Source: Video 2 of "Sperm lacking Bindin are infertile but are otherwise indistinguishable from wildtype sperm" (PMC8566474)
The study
Bindin is a protein of the sea urchin sperm acrosome, a secretory vesicle at the tip of the head, and is known for its role in sperm-egg interaction. The authors injected fertilized eggs of Hemicentrotus pulcherrimus with Cas9 mRNA and guide RNAs against the bindin gene, raised the animals to adulthood and examined sperm from the males.

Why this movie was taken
It is part of the comparison of sperm form and swimming. Two panels side by side: A (left), wildtype sperm; B (right), sperm from a bindin-knockout (KO) male; which male is not stated. Live, unlabelled sperm by phase contrast, no fluorescent marker; contrast enhanced in ImageJ. Each sperm has a compact head and a long tail (flagellum). The methods give recording at 90 frames per second; playback is 10 times slowed. No clock is printed; many of the file's frames are repeats (about 45 distinct). Scale bar 10 µm.

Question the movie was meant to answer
How do the tail beat, swimming and overall shape of sperm from a bindin-KO male compare with those of wildtype sperm?

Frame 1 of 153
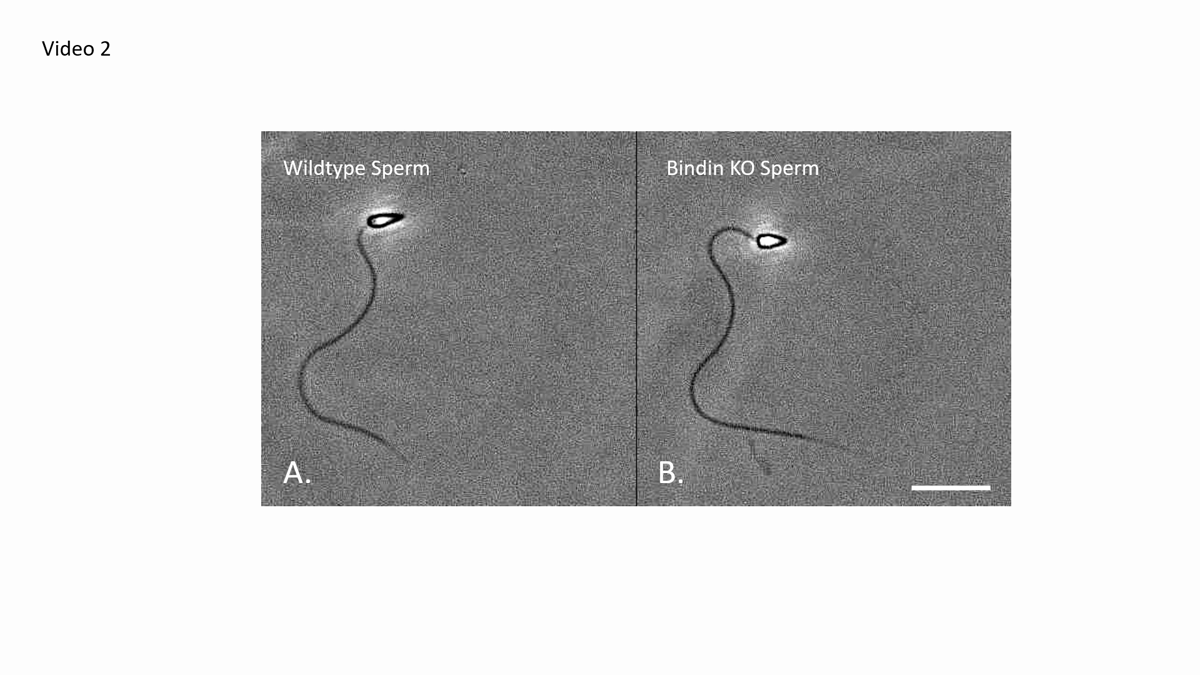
Each sperm is a stripped-down delivery cell: a conical head packed with condensed DNA, a small acrosome at its tip, a mitochondrion at its base, and one long flagellum. In sea urchin sperm generally, dynein motors slide the microtubule doublets of the 9+2 axoneme, and their regulated activity turns sliding into bends that travel from head to tail tip and push the cell forward. Bindin sits apart from this engine, stored in the acrosome until exocytosis exposes it for egg binding. The comparison therefore asks whether losing the gene disturbs sperm construction or motility, which could confuse any fertilization defect.

At this instant both cells look intact. Each has a compact, tapered head and a single continuous flagellum thrown into alternating bends, as expected of an active beat. The wildtype head is about 4.7 µm long and the KO head about 3.8 µm and slightly wider; the flagella can be followed for roughly 43 and 48 µm. The KO flagellum is sharply curved just behind the head, where the wildtype one bends less widely; the two cells are probably at different beat phases, since one frame cannot show wave travel or swimming. Each tail ends in a few faint micrometres, which may be the thin terminal piece. The acrosome is not resolved, so Bindin's absence cannot be judged here.

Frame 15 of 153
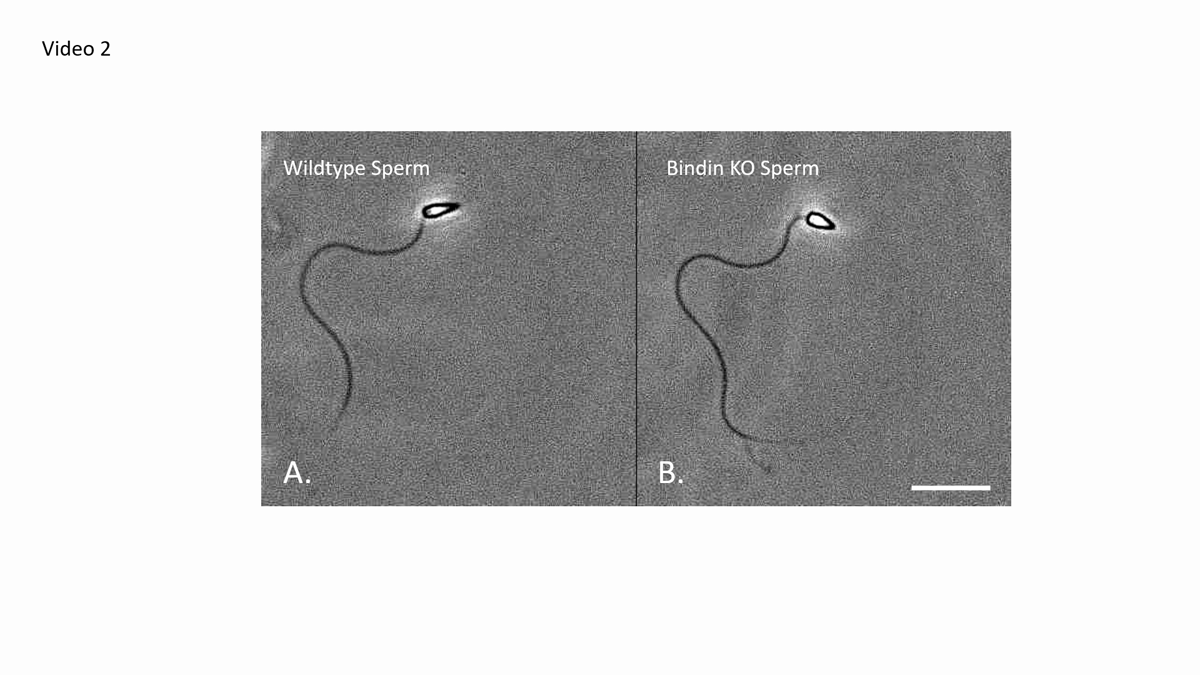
Both axonemes are beating and driving the cells forward. In the wildtype and the KO sperm alike, a bend forms just behind the head, moves down the flagellum and fades near the tip while a new one starts. This is probably dynein activity switching sides of the axoneme and spreading tailward, pushing back on the water. Each head swings from side to side, as expected from the side forces of the beat, yet advances along its own axis by about 7 µm.

Two recorded images bring each tail just short of its starting shape and three overshoot it, so over these four images (about 44 ms at 90 frames per second) each cell makes roughly one and two-thirds beats. That is about 36–39 beats per second, with swimming near 150–160 µm/s. The wildtype flagellum also made a tight bend behind its head mid-interval, supporting beat phase as the reason for the earlier difference. In this one KO cell, wave initiation, propagation and thrust work without obvious impairment, consistent with Bindin acting outside the motor.

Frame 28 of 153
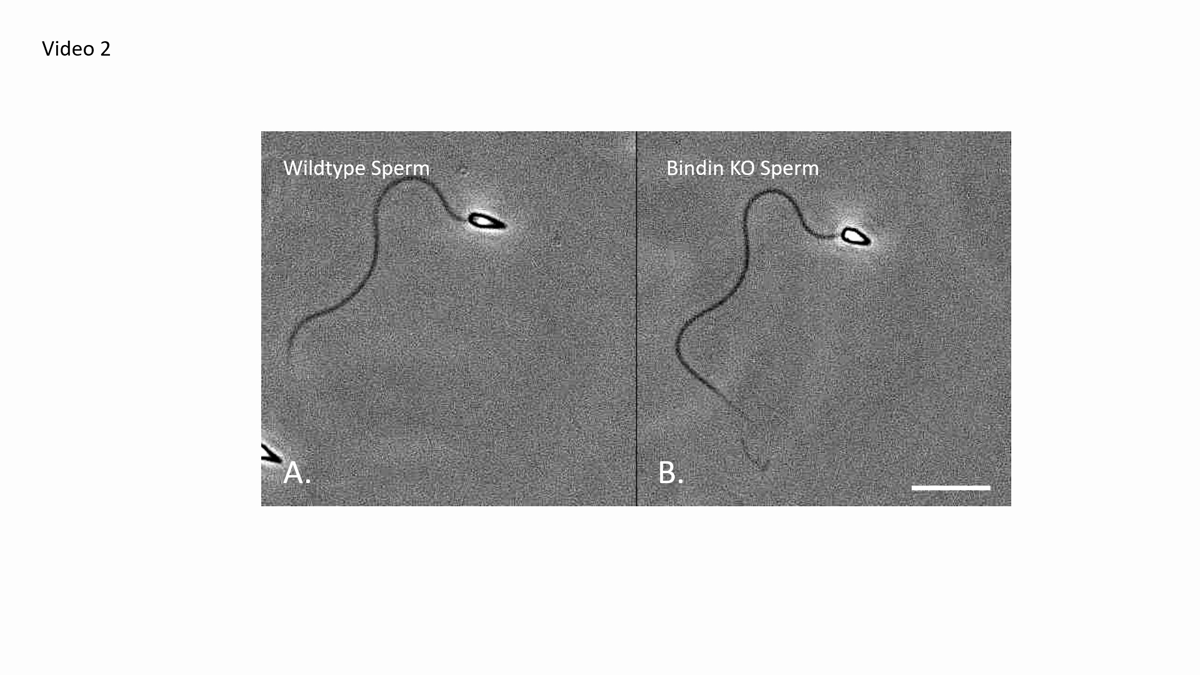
Both sperm keep a steady beat but bend unequally to the two sides, so their swimming is curving. In each flagellum, the bends on the outer side of the turn are tighter than the opposing ones, and the head heads away at an angle to the trailing tail. Sea urchin sperm confined near a surface generally swim in circles, and calcium entry makes their beat more asymmetric (PMC5484689); calcium is not measured here.

Bends again pass tailward, and each flagellum completes about one and three-quarter beats over roughly 44 ms, so the rhythm is unchanged. The wildtype head advances about 6 µm and the KO about 5 µm, a gap within the uncertainty of head swing.

The KO head stays shorter and wider than the wildtype one through every position so far, possibly from tilt, focus or individual variation. A second wildtype sperm head is entering. The faint hook near the KO tail tip stays put as the cell moves, so it is not part of its flagellum.

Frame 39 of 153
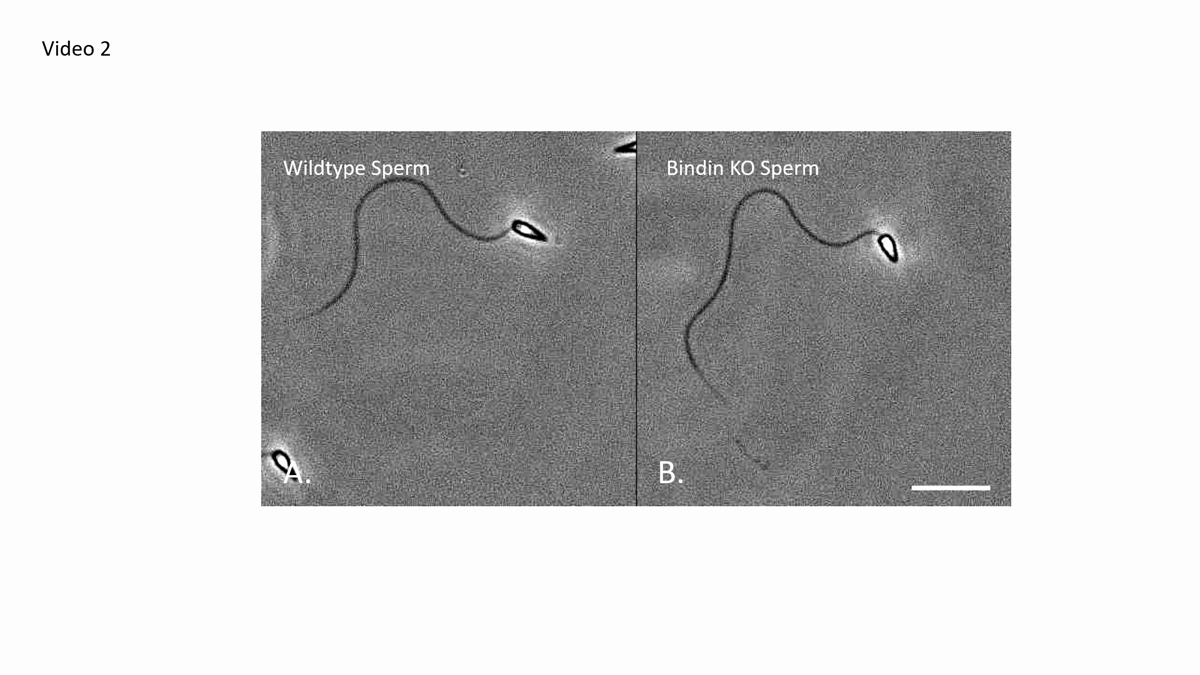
Both axonemes keep producing regular waves, and the unequal beat is steering the two sperm around the same way, clockwise as viewed. In each flagellum a tight outer bend travels tailward, its successor forms behind the head, and that bend is now moving down the tail, about 19 µm along in both. Over about 33 ms the wildtype head advances roughly 6 µm and the KO head 4.5 µm, still similar given head swing. The KO head is angled more steeply into the turn, but part of that is beat-phase swing. The shared turning sense suggests that the KO axoneme keeps the normal sidedness of its beat, provided both cells are swimming against the same side of the chamber.

Both flagella make about one and a quarter beats in these three images, which again gives about 38 per second.

The KO head still looks shorter than its wildtype neighbour's, but one cell cannot establish a Bindin effect. More wildtype sperm are swimming in.

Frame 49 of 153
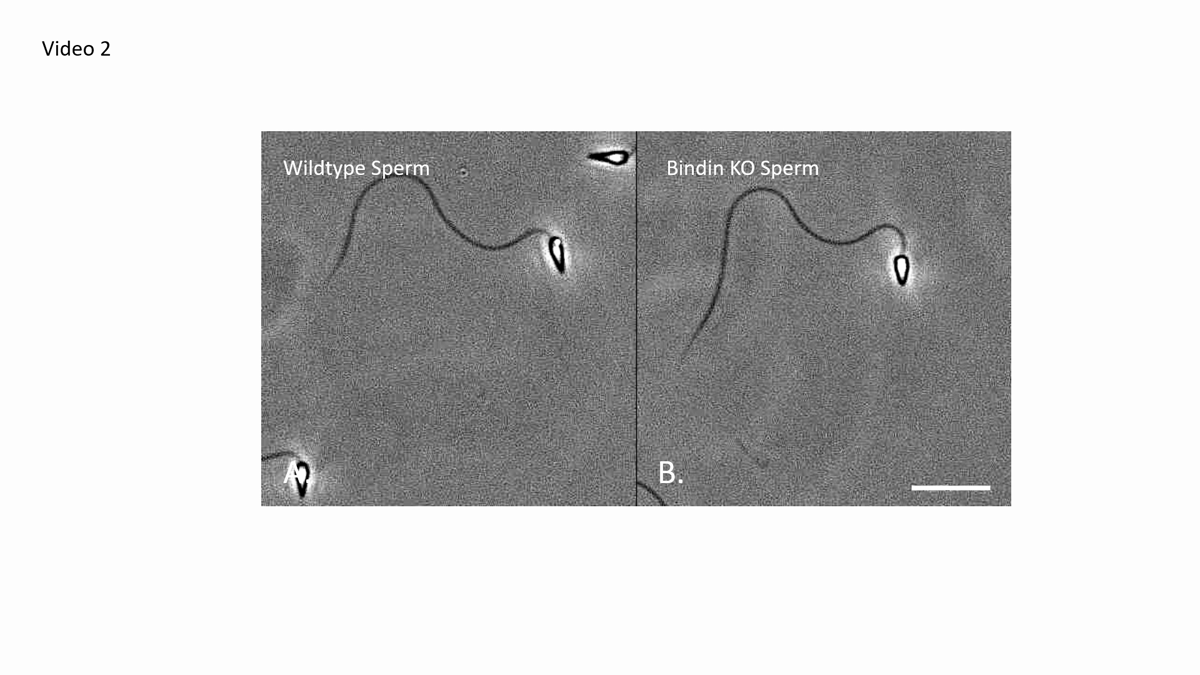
Both flagella are still turning dynein-driven beats into a clockwise swing of the cell. The wildtype sperm, heading obliquely before, now points almost straight down the arc, and the KO head has turned too, although part of each swing is the beat. In both, the outer bend travels tailward while a new one forms behind the head. Two images fall short of a full cycle and three overshoot it, as in the previous intervals, so the beat stays steady in both cells.

Over about 33 ms the wildtype head moves about 5 µm and the KO about 3.5 µm. The KO has lagged slightly over the last three intervals, perhaps from tighter turning or ordinary variation between cells rather than loss of Bindin.

Another KO flagellum sweeps in and out at the panel edge, so a second KO cell is also beating. The newly entered wildtype head has a long narrow tip like its neighbour's; the blunter KO head still represents one cell.

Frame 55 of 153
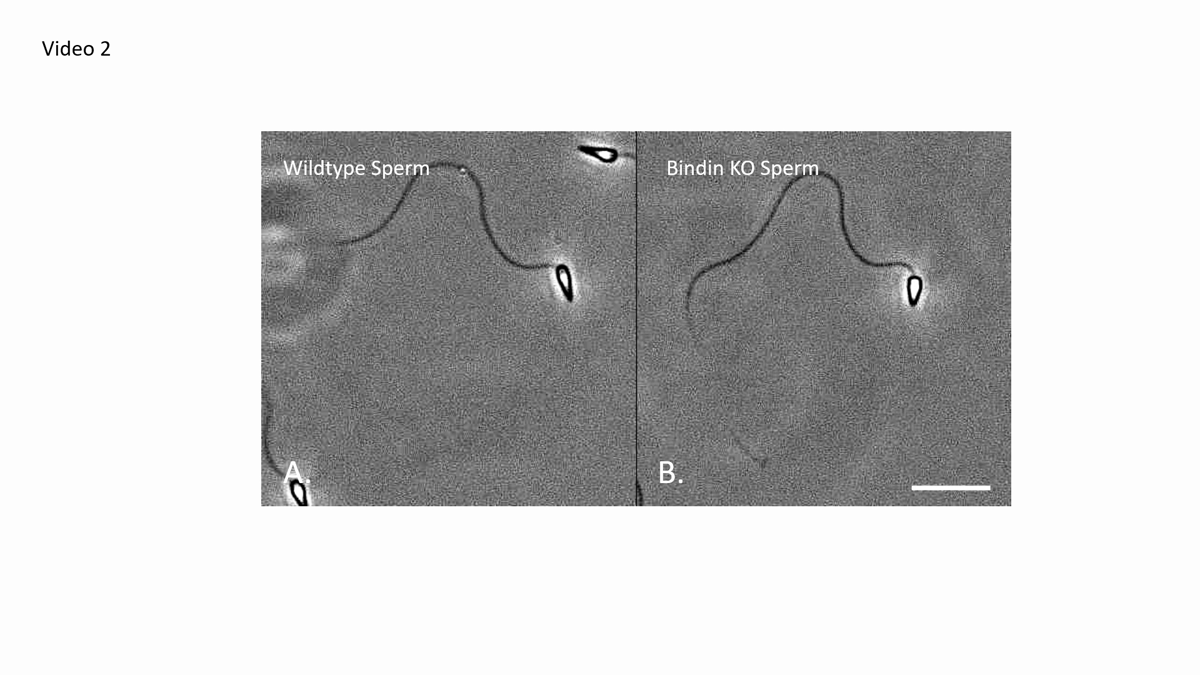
Both axonemes complete nearly one more beat, and bends run cleanly down both flagella, though not equally far per image. An outer bend near the head moves from about 9 to 22 µm along the wildtype flagellum in one recorded image, and from about 11 to 21 µm along the KO one, while the older bend moves toward the tip. That is roughly 1.2 mm/s and 0.9 mm/s, several times faster than the cells swim: at this scale viscosity dominates, so the flagellum slips through the water and only part of the wave motion becomes forward progress.

Over about 22 ms the wildtype head advances roughly 3.5 µm and the KO about 3 µm. The smaller gap weakens my earlier mention of a KO lag, but a slower wave would be one way to produce it. The heads rock but end pointing much as they began, so much of the previous swing was probably beat rather than turning.

The blunter KO head persists, but no failure of propagation is visible in this cell.

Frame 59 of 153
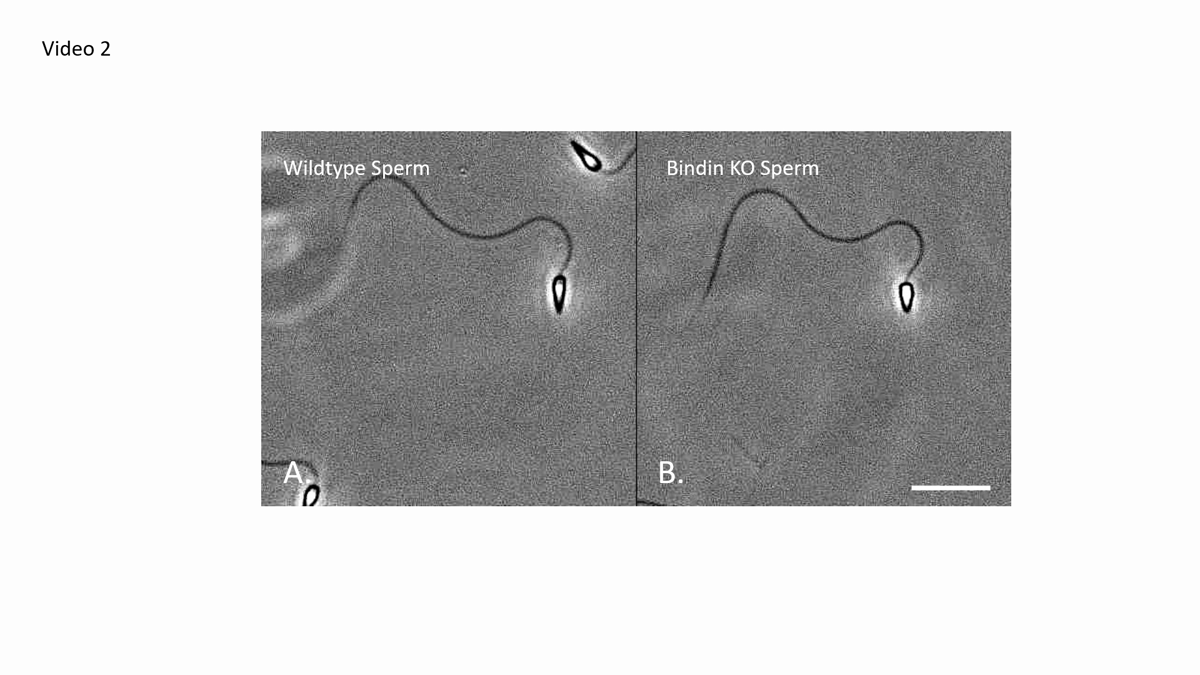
Each axoneme advances its wave by a little under half a cycle: dynein-driven sliding now bends the region just behind the head toward the outer side, while the previous outer bend moves on toward the tip. That older bend goes from about 22 to 34 µm along the wildtype flagellum and from about 21 to 31 µm along the KO one. In one recorded image (about 11 ms) that is roughly 1.1 and 0.9 mm/s. Successive outer bends lie about 29 µm apart on the wildtype flagellum but only about 24 µm apart on the KO one, so at a nearly equal beat rate the KO carries shorter, slower waves.

The wildtype head yaws clockwise by about 20° as the new basal bend forms, and so do both neighbouring wildtype heads, one by about 30°; the KO head hardly turns. This fast swing is probably mostly reaction to the bend rather than lasting turning. The wildtype and KO heads each move about 1.5 µm. The KO head remains shorter and blunter.

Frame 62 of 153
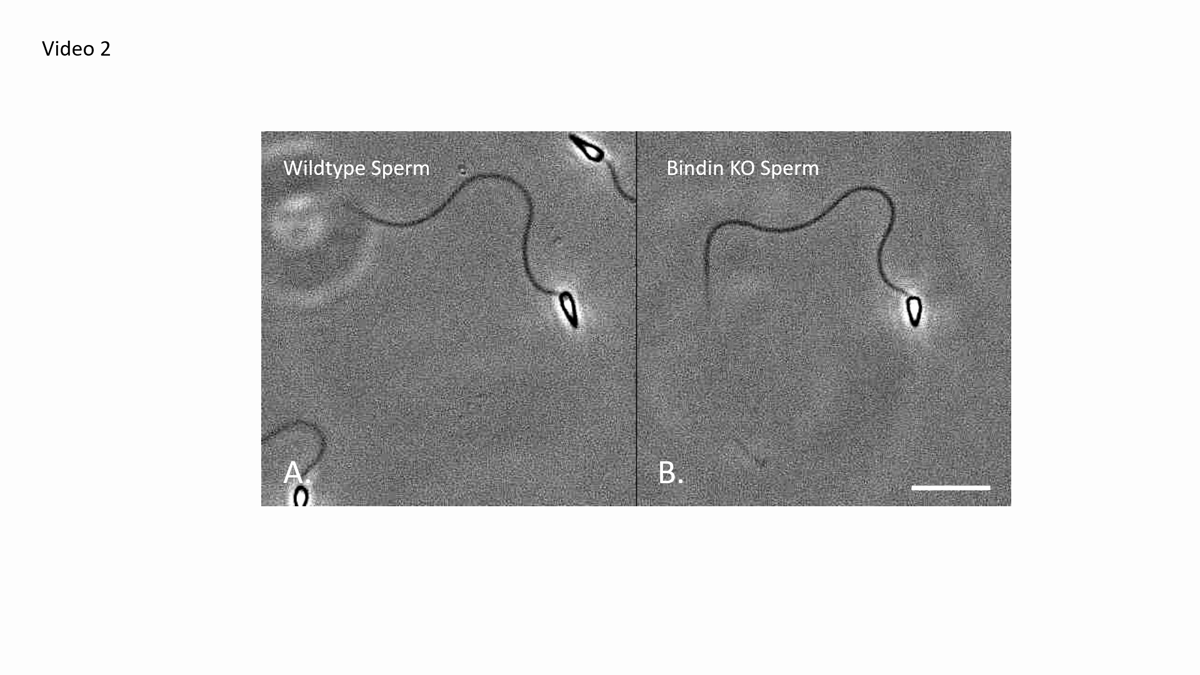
Each axoneme has reversed its bending behind the head: an opposite, inward bend has formed there, while the outer bend made earlier has moved on tailward. Dynein sliding has probably switched sides at the flagellar base. The outer bend goes from about 5 to 18 µm along the wildtype flagellum and from about 6 to 16 µm along the KO one; in one image (about 11 ms) that again makes the wildtype wave faster, roughly 1.1 against 0.9 mm/s.

The wildtype head swings back counterclockwise by about 20°, and the two neighbouring wildtype heads do the same, which supports reading the earlier clockwise yaw as recoil from the beat rather than lasting turning. The KO head again barely turns. Both heads advance about 2 µm.

The older KO bend is still visible near 40 µm, whereas the wildtype one has run off the end of its shorter flagellum. The KO base switches as readily as wildtype.

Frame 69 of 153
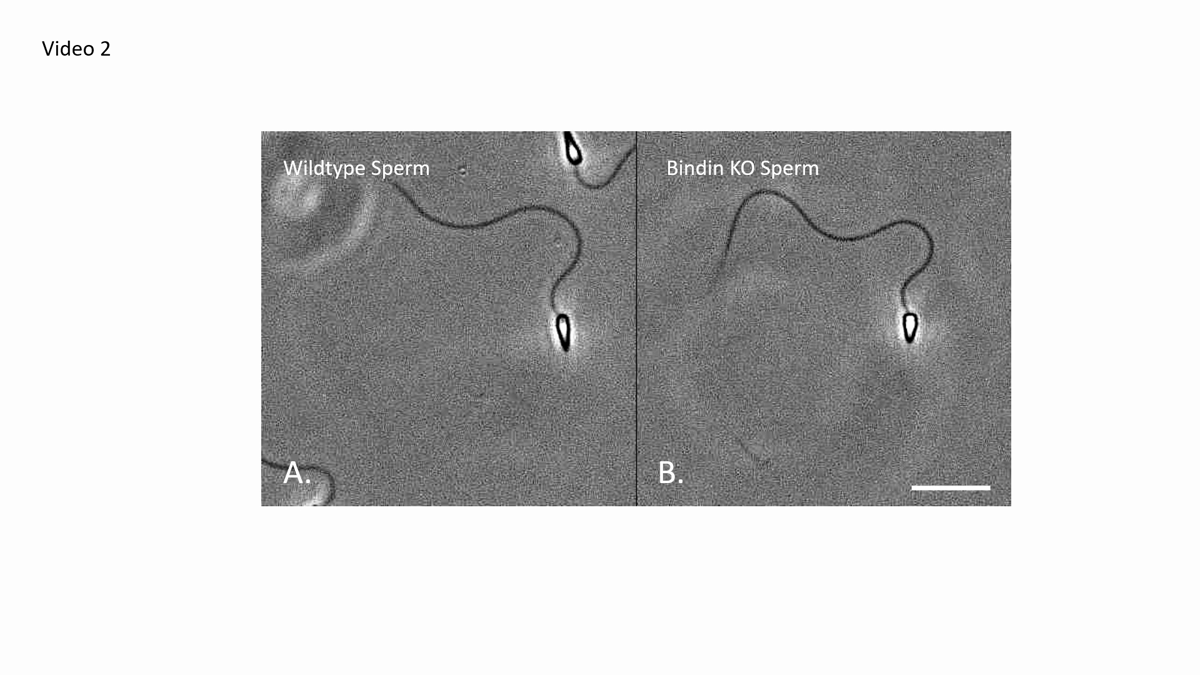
Each axoneme runs through most of another beat: a new outer bend starts at the base, then the base bends back inward as that bend moves tailward. The new bend is now about 14 µm behind the wildtype head and 12 µm behind the KO head, each about 4 µm short of where its predecessor began. The two images (about 22 ms) therefore span a little over four-fifths of a cycle, or about 36–38 beats per second in both. The older outer bend is still visible near 36 µm on the KO flagellum, so its waves reach the distal axoneme.

The wildtype head yaws clockwise about 45° as the basal bend forms, then recovers about 30°. The KO head rocks the same way but less, by 25–30° and most of the way back, perhaps from a difference in phase or basal bend size.

The wildtype head advances about 3 µm and the KO about 2 µm. I dismissed the KO lag too readily: small shortfalls recur, so this cell may swim somewhat slower despite a nearly matched beat. One cell cannot tie that to Bindin.

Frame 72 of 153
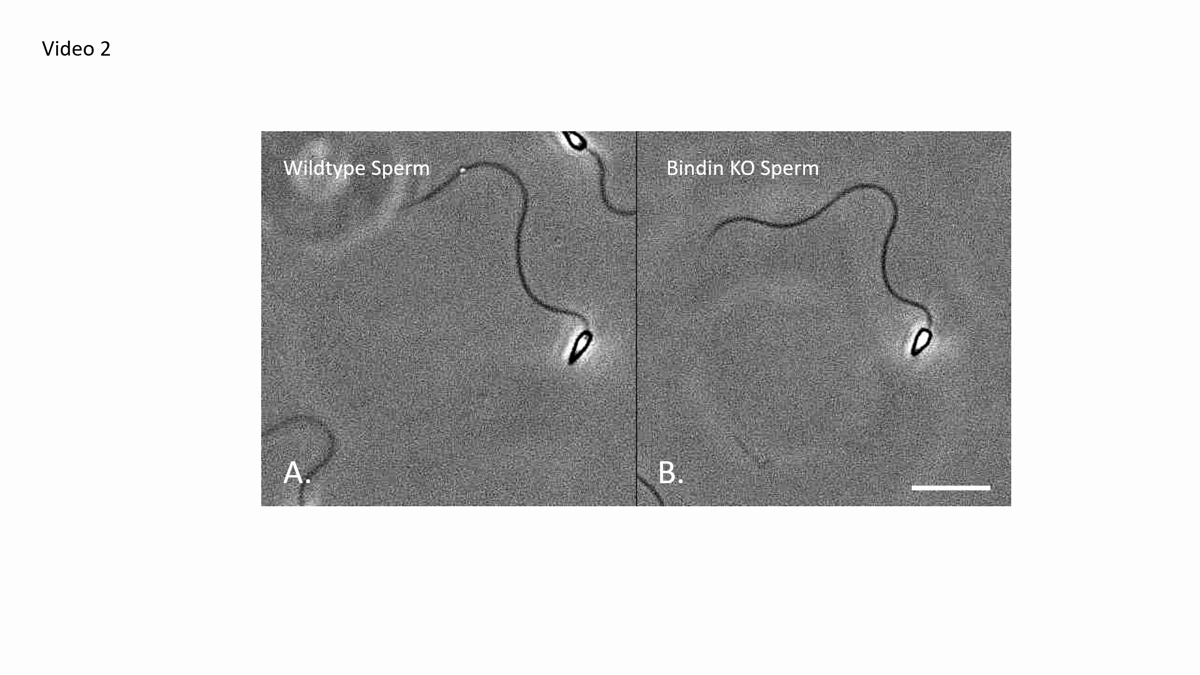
Both axonemes are starting a new beat: the base reverses toward the outer side again and makes a fresh small hook just behind the head, while the previous outer bend runs on from about 14 to 27 µm along the wildtype flagellum and from about 12 to 21 µm along the KO one. In one image (about 11 ms) that is roughly 1.2 and 0.9 mm/s, so the KO wave is again the slower one. It still reaches the distal tail.

Both heads recoil clockwise, by about 35° in wildtype and nearly 30° in the KO. Since the two beats are now closely in phase, phase alone is a weaker explanation for the KO's smaller rocking; basal bend size or ordinary variation between cells remains possible. The departing wildtype neighbour yaws the opposite way, probably because it is at another beat phase.

Forward progress is about 3 µm in wildtype and 2.4 µm in the KO. The bright spot on the wildtype tail is a stationary particle, not a droplet.

